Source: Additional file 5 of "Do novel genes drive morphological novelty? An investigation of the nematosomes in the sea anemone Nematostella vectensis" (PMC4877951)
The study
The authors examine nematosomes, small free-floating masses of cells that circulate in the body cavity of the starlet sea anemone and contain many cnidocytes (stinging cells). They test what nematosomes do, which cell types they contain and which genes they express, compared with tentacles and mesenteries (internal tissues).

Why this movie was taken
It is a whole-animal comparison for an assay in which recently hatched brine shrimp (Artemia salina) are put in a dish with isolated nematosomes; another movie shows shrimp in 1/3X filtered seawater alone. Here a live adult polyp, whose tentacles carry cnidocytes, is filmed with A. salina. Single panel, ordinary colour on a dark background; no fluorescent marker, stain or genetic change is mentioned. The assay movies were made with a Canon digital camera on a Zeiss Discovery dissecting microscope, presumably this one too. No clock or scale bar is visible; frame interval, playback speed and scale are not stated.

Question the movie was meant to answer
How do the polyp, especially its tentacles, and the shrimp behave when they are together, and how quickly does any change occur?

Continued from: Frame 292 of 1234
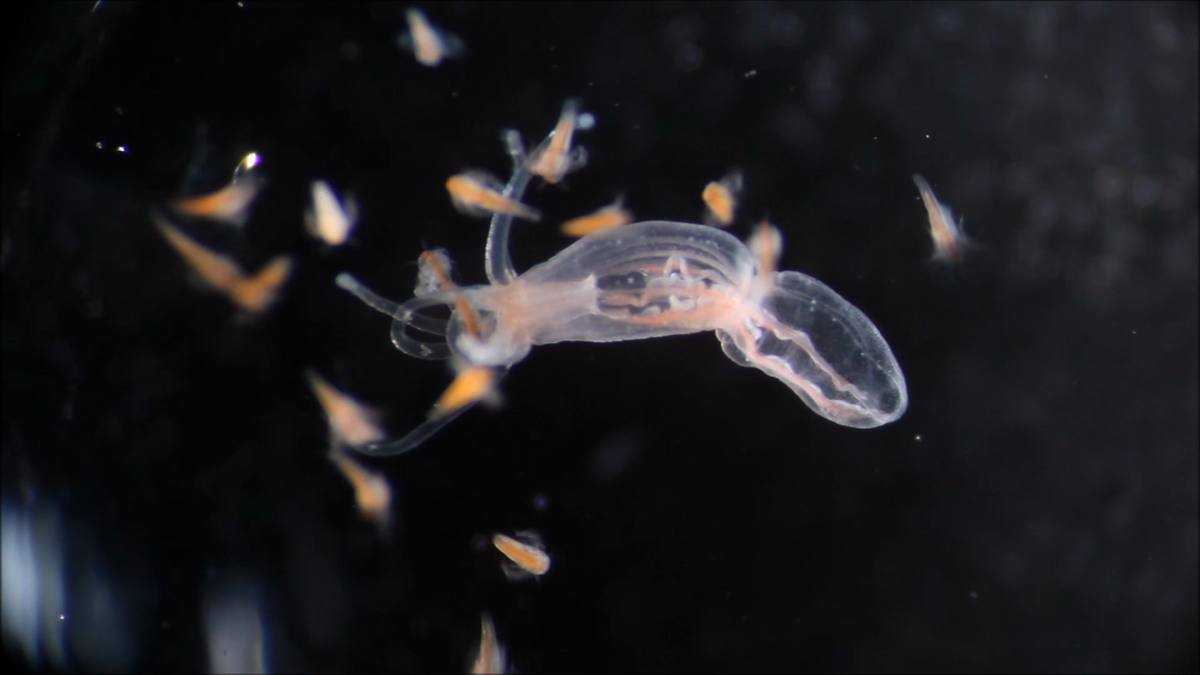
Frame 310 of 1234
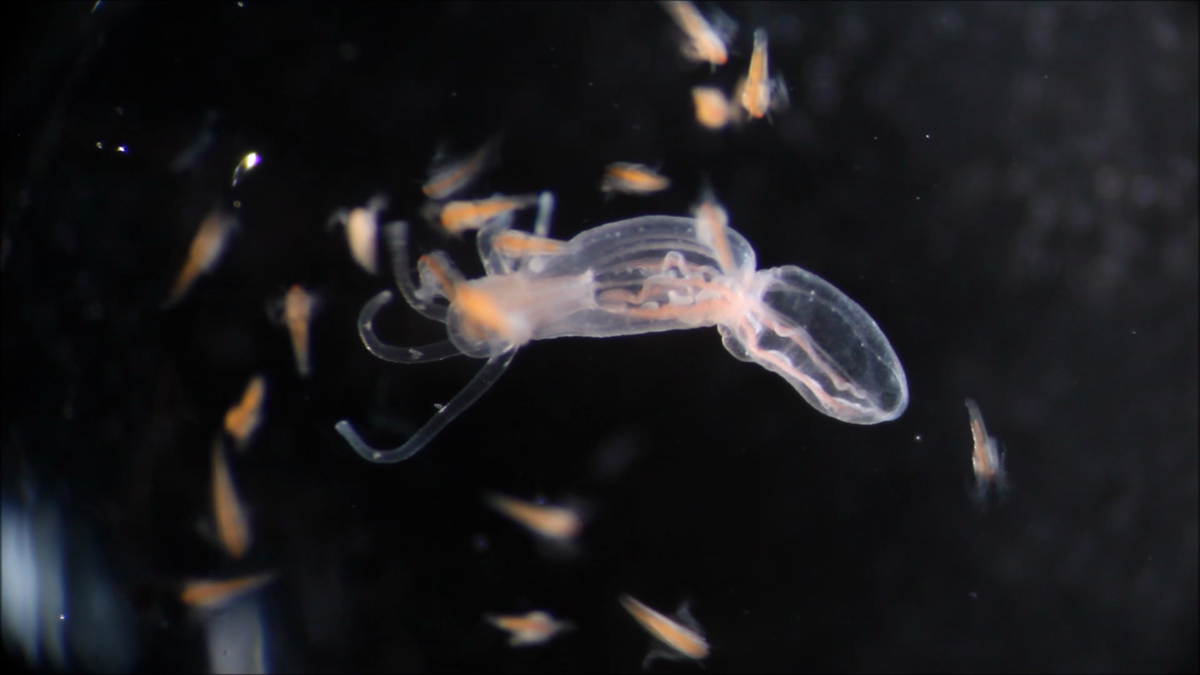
The polyp closes its upright tentacle around prey while the first bundle stays at the mouth. The thrashing shrimp is still at that tentacle's tip when the outer part bends around it at about frame 295, then coils toward the crown by frame 301, probably by one-sided contraction of longitudinal muscle. A second shrimp crosses there, but from frame 304 one lies in the bend and both stay almost still against the tentacle and nearby column, so at least one is probably held by cnidocytes.

The out-of-focus shrimp at the lower crown does not leave either: from about frame 304 it pivots over the first bundle and the folded side tentacle. It may be tethered, though it lies at another depth.

Elsewhere contacts fail. The lower forward tentacle's two shrimp leave, exposing a bare tip by frame 304 that keeps the hook it formed while they were there. A pale shrimp touches another forward tip around frames 304 to 307; the tentacle then swings upright, but a gap separates them by frame 310. The prey-free coil opens into a hook, so flexion can relax again. One shrimp lingers tail-first against the front column just ahead of the waist. The body slide has stopped, and the column remains extended.

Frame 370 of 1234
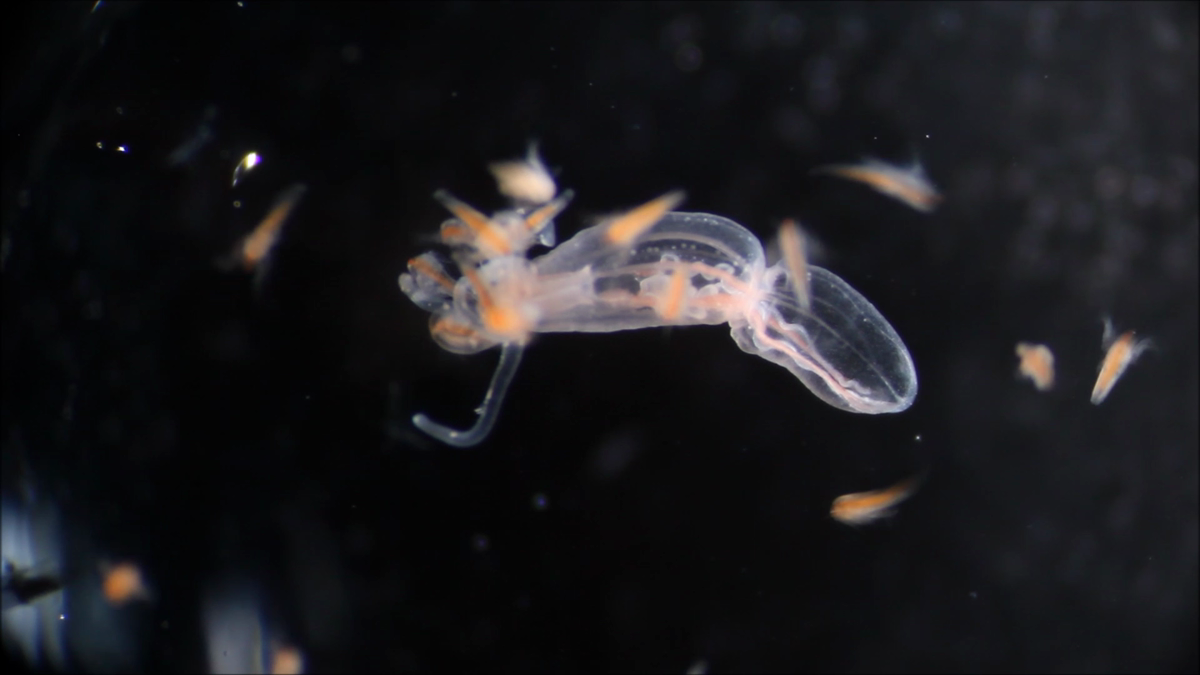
The polyp's feeding response reaches its strongest point so far: most of the crown has closed around prey, and a clear capture sequence runs from contact to wrapping. The forward tentacle that had opened from a coil into a hook still reaches outward at frame 319, when a shrimp swims in above it. The shrimp overlaps its outer bend at frames 325 to 331, and by frame 337 the tentacle is short and curled with the shrimp at it. It draws the shrimp to the crown by about frame 360 and loops around it by frame 370, strong evidence for cnidocyte attachment followed by longitudinal-muscle shortening.

Shrimp also stay against the upper side of the crown, strengthening the earlier hold there, and the out-of-focus one keeps pivoting over the mouth bundle, making a tether more likely. Their persistence fits venom subduing them, but paralysis is not directly shown. The lower forward tentacle shortens with its tip still hooked and empty.

The shrimp beside the waist stays tail-first against the front column until about frame 350, then leaves, so any hold by the body wall was brief. Catches still project outside and the column stays extended, so ingestion still lags. Fewer free shrimp in view does not mean they were eaten, since many swim out of the field.

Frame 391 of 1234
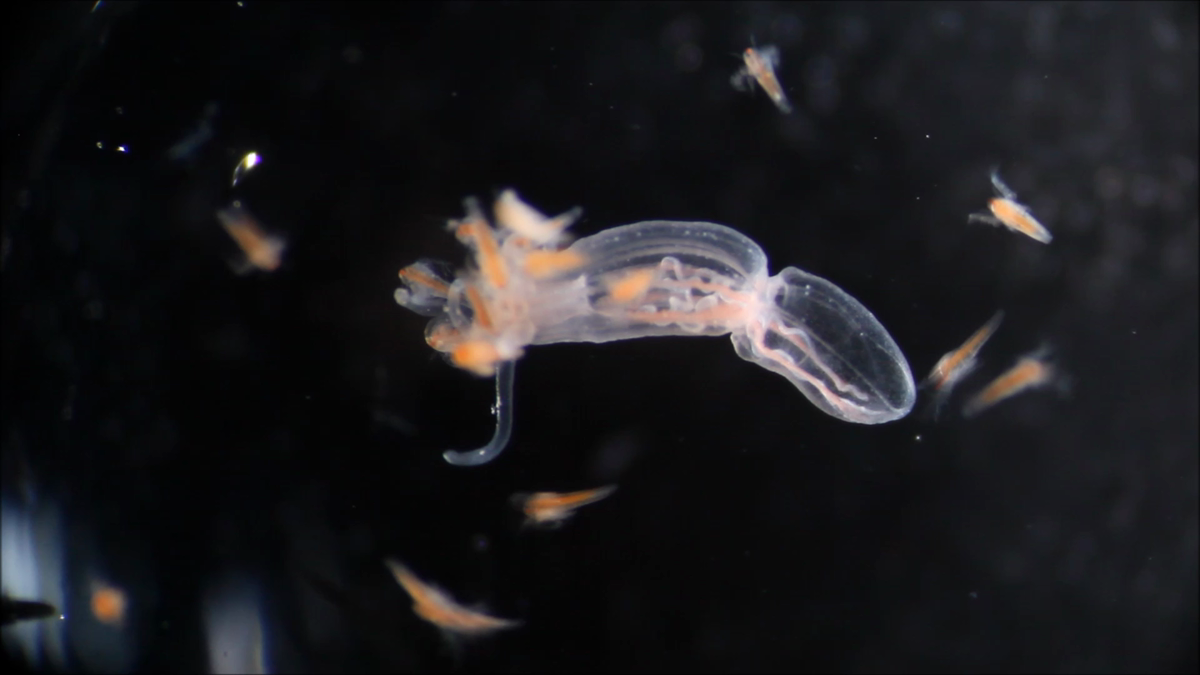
The polyp is keeping its bundle gathered at the crown and reshaping the column behind it, still without visible ingestion. The front column broadens just behind the crown, the inner end of the pharynx looks more flared, and the upper side of the waist becomes a sharper notch by frame 391. Circular muscle tightening at the waist and relaxing in front would probably shift cavity fluid forward. This could help open the pharynx for food, or simply continue the slow peristalsis seen before feeding.

The out-of-focus shrimp over the mouth moves to the lower crown without leaving it. The pale shrimp pivots beside the upper crown and ends against it, making a tether more likely, though it too is out of focus. Another shrimp moves from over the column to the upper crown base and slows there, a possible contact. The shrimp over the mesenteries is not swallowed: around frames 376 to 382 it projects past the body wall, so it is swimming outside. The lower forward tentacle straightens at its base and stays hooked at the tip without visible prey.

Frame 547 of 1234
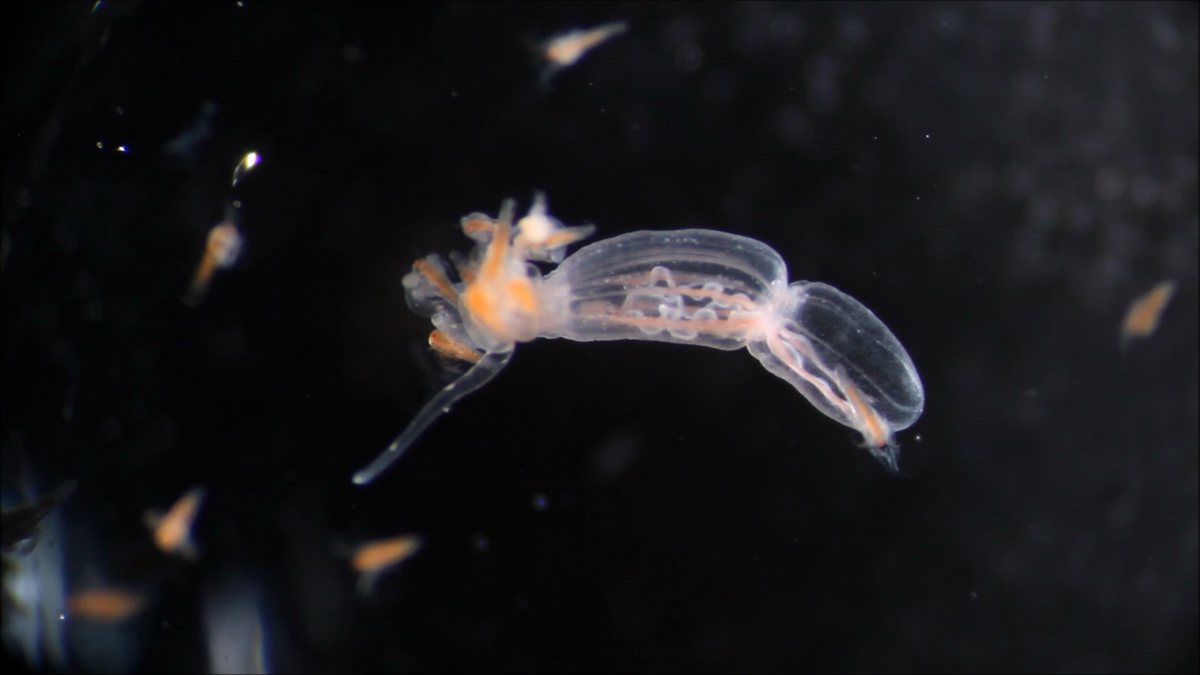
The polyp shifts from catching to holding and handling prey. Most tentacles stay curled around the bundle, while the empty lower forward tentacle unhooks by about frame 443, lengthens, then swings forward by frame 547. Its longitudinal muscle has probably relaxed, letting cavity fluid refill the hollow tentacle, so its flexion was reversible and it is free to fish again.

The pale shrimp turns but keeps its place against the upper crown, now strong evidence of a tether. At the crown's centre, a long prey outline from frames 469 to 521 looks compact by frame 547. It may be folding toward the mouth, but end-on rotation would look the same, and no prey is visible in the pharynx.

The waist creeps footward and the front column fills out closer to the crown, consistent with continuing slow peristalsis. The shrimp that lay over the mesenteries is gone by frame 417, confirming that it was outside. Others visit the rear column, and from about frame 523 one lies with its tail end overlapping the wall near the foot while its head swivels outside; a weak tether is possible. Clear lasting holds remain confined to the crown.

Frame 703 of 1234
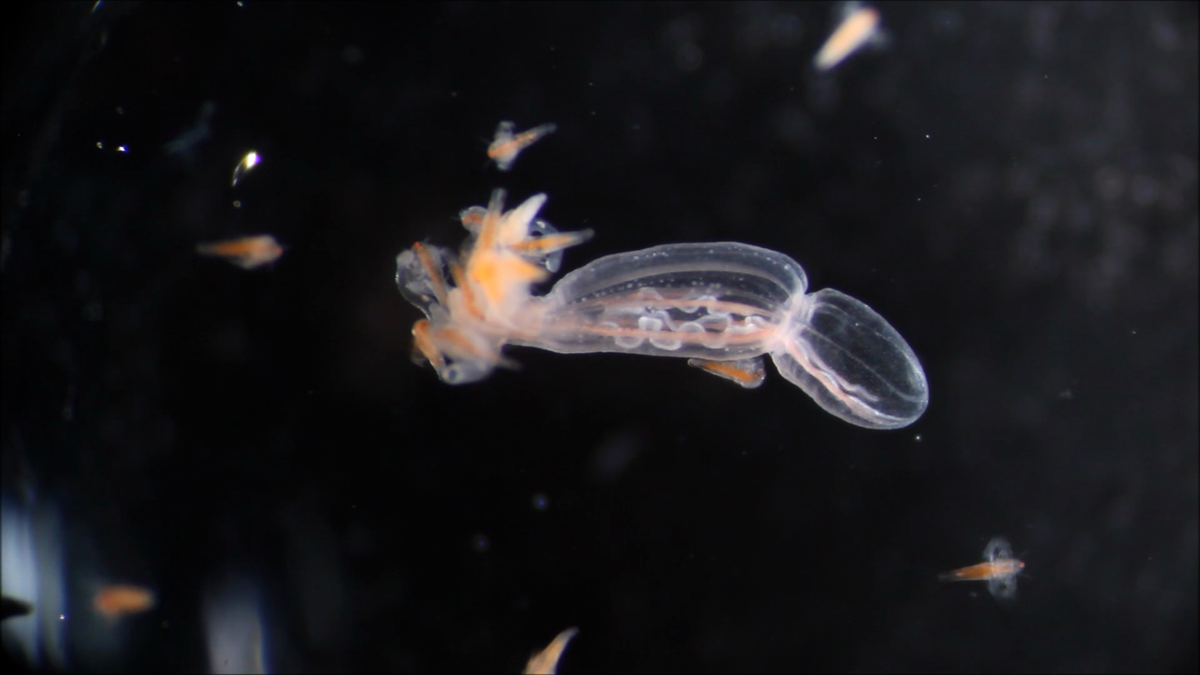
The polyp adds another probable catch with the tentacle that had unhooked. That tentacle lengthens and swings forward until about frame 625, consistent with relaxed muscle and fluid refilling. A shrimp then swims across it at frame 661 and stays over its base and the neighbouring wrapped catch. The tentacle is still long at frame 676, folds by frame 682 and is a tight curl around the shrimp by frame 688. Rapid longitudinal-muscle contraction, probably triggered by contact and cnidocyte discharge, best explains a collapse within about 12 frames. Holding prey has therefore not stopped further capture.

The pale shrimp keeps one pose from frame 573 onward after its earlier pivoting, which fits venom taking effect. A shrimp above the crown also hovers for most of the interval with no visible tentacle attached, so stillness alone proves neither tethering nor paralysis. The central prey changes outline as the bundle rearranges, still outside.

The waist creeps footward again, lengthening the front column, so slow peristalsis probably continues. The shrimp at the rear column swivels about its tail end for over 100 frames, comes clear of the wall around frame 673, then works farther forward along the column, so any tether was weak.

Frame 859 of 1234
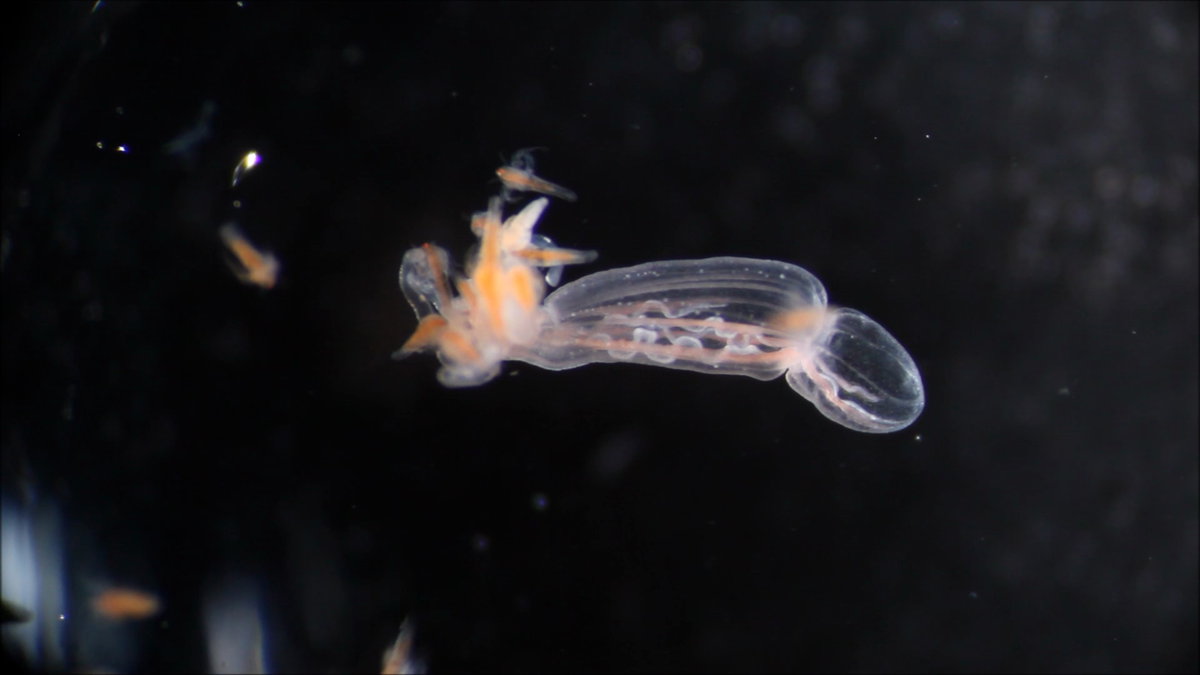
The polyp keeps working its catch at the mouth while the peristaltic constriction continues footward, lengthening the front column and shortening the rear bulb. The central prey changes outline repeatedly through frame 859, probably turned by small contractions of the surrounding tentacles and oral tissue. No food is recognisable in the pharynx, so this looks like handling before ingestion. The blurred patch over the waist at frame 859 appears suddenly and is probably a swimmer outside.

The column wall proves a poor trap: the shrimp beside it swings outward with its tail still near the wall at frames 729 and 755, then departs by frame 807. Any hold was temporary, fitting weaker or sparser cnidocyte attachment than on tentacles, though it may simply have been swimming there.

The shrimp above the crown turns, then keeps its pose from about frame 781, close to an upward-pointing tip. A tether is now more plausible but unresolved, and its changing appendages argue against full paralysis.

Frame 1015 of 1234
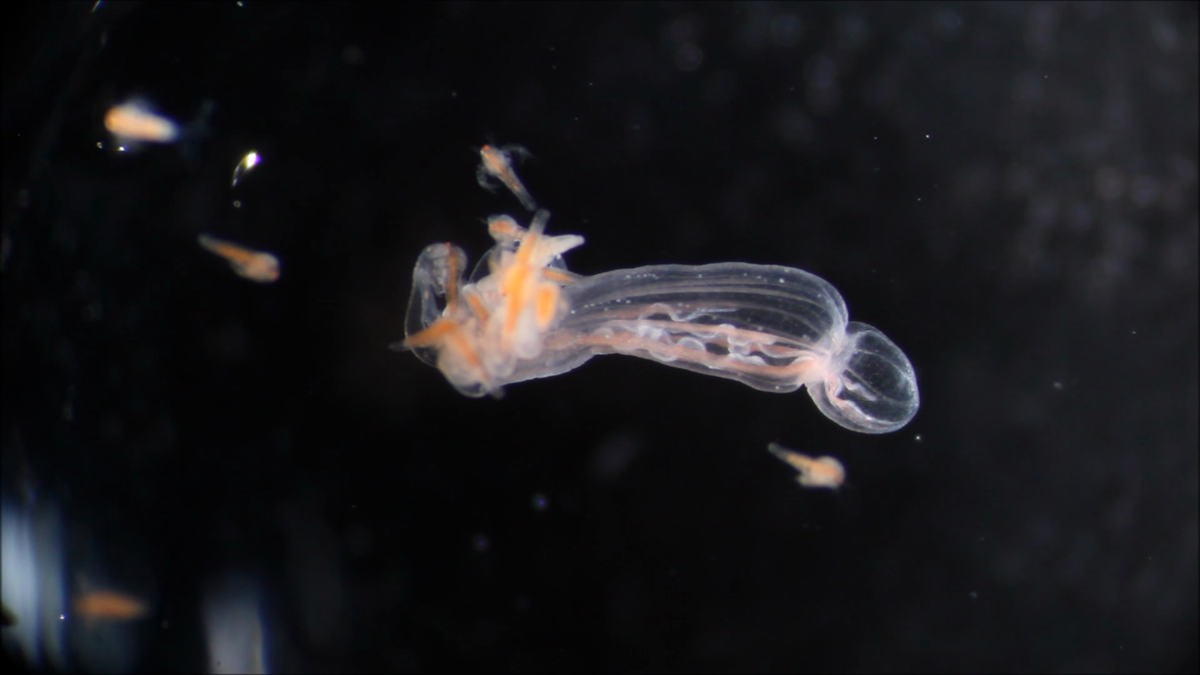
The polyp is still rearranging its catch rather than visibly swallowing it, while the constriction keeps moving footward and leaves a smaller, rounder rear bulb. The central prey and the pale shrimp beside it, held with one pointed end outward, tilt back toward the column together, mostly after frame 963, and the oral end broadens. Their shared movement suggests that contracting tentacles, or an oral disc spreading around the food, turn them, rather than one shrimp struggling. The prey end that stuck out over the column is barely visible by frame 1015, but it may be covered or turned rather than drawn in.

At the far edge of the crown, the clear tentacle around a shrimp lengthens slightly, perhaps as its muscle relaxes and fluid refills it without releasing the prey.

The shrimp above the crown pivots, and its tail comes up to the central prey's tip, so a tether there is possible. However, another shrimp turns in place well clear of the tentacles, so hovering alone remains weak evidence. One swimmer passes close to the lower crown around frame 885 and escapes; no new capture is evident.

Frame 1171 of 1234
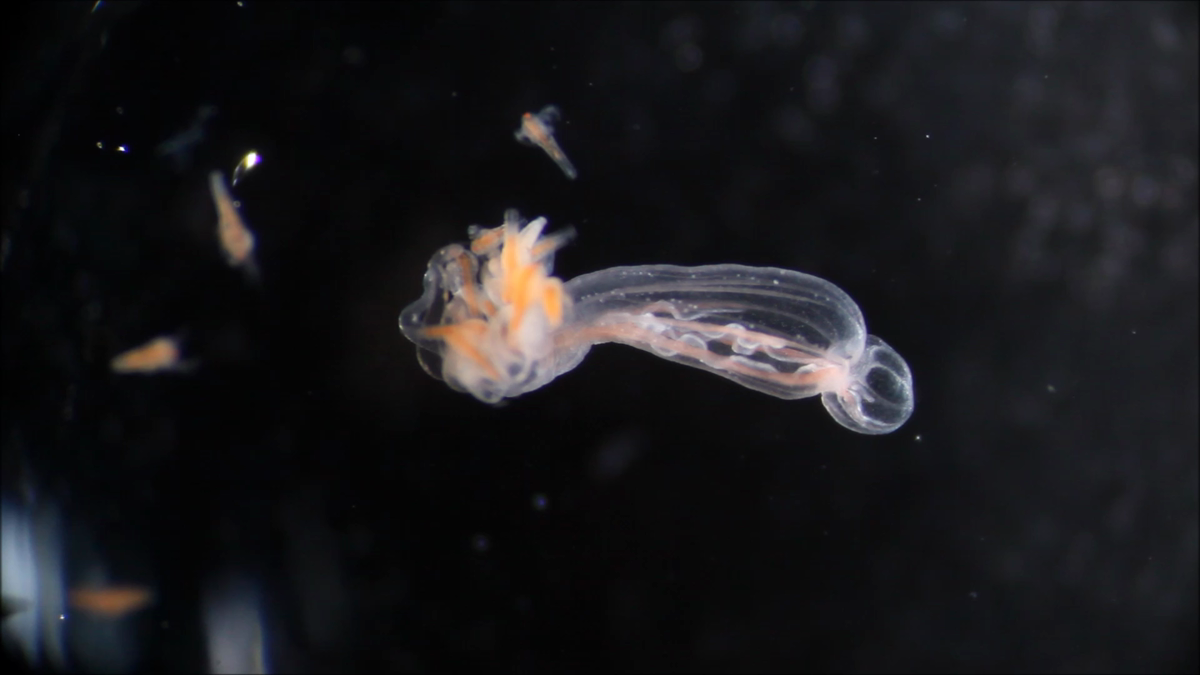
The polyp keeps compacting its catch at the mouth. The shrimp projecting from the far edge of the crown keeps its outward tip exposed until frame 1145. By frame 1171 the tip is farther in, and the clear tentacle, bulging and kinked since about frame 1093, bends beyond it. That tentacle is probably folding around the prey as its muscle shortens unevenly and fluid shifts within its hollow core; prey and tentacle could also simply have rotated. No food is recognisable in the pharynx.

The pale shrimp beside the central prey swings upright by frame 1041, and the prey end over the column comes back into view between frames 1039 and 1096. The earlier tilt was therefore reversible handling, and that prey had been turned or covered, not drawn in. The shrimp above the crown drifts away, opening a clear gap, which weakens the suggested tether. Unheld shrimp farther out still turn and travel, so nearness to the feeding polyp does not stop them, whereas held animals remain gathered at the crown.

The constriction creeps footward again, shrinking the rear bulb, as slow peristalsis continues alongside feeding.

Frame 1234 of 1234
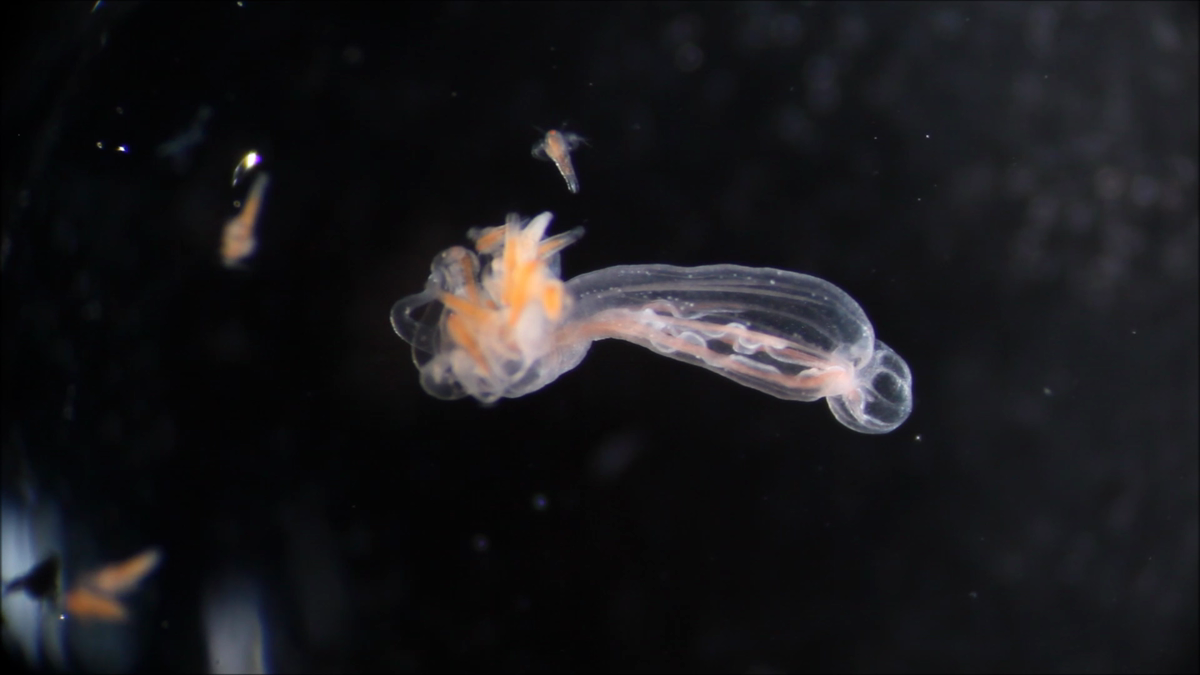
The polyp ends the movie still holding and rearranging its catch at the mouth, with no food recognisable in the pharynx. At the far edge of the crown, the clear tentacle balloons farther outward as the shrimp beside it turns and its outward tip is withdrawn. A second rounded, clear lobe bulges from the lower crown from about frame 1186. Uneven muscle contraction probably shifts fluid within hollow tentacles, though rotation of the bundle remains possible. The waist creeps only slightly footward.

Free *Artemia* remain active: one swims well away from the crown, another reverses its orientation, and the one above the crown turns with a clear gap beneath it, further weakening the suggested tether. The second catch, wrapped by its tentacle, by contrast shows little movement between frames, less than half as much as around frames 400 to 700. Loss of free movement is therefore confined to shrimp at the crown, fitting local cnidocyte attachment rather than a general effect of sharing the polyp's water.

The first probable capture came within about 30 frames of prey release, whereas ingestion is still not visible roughly 1,000 frames later. Venom paralysis remains likely but unproven, since tight wrapping would also quiet the prey.

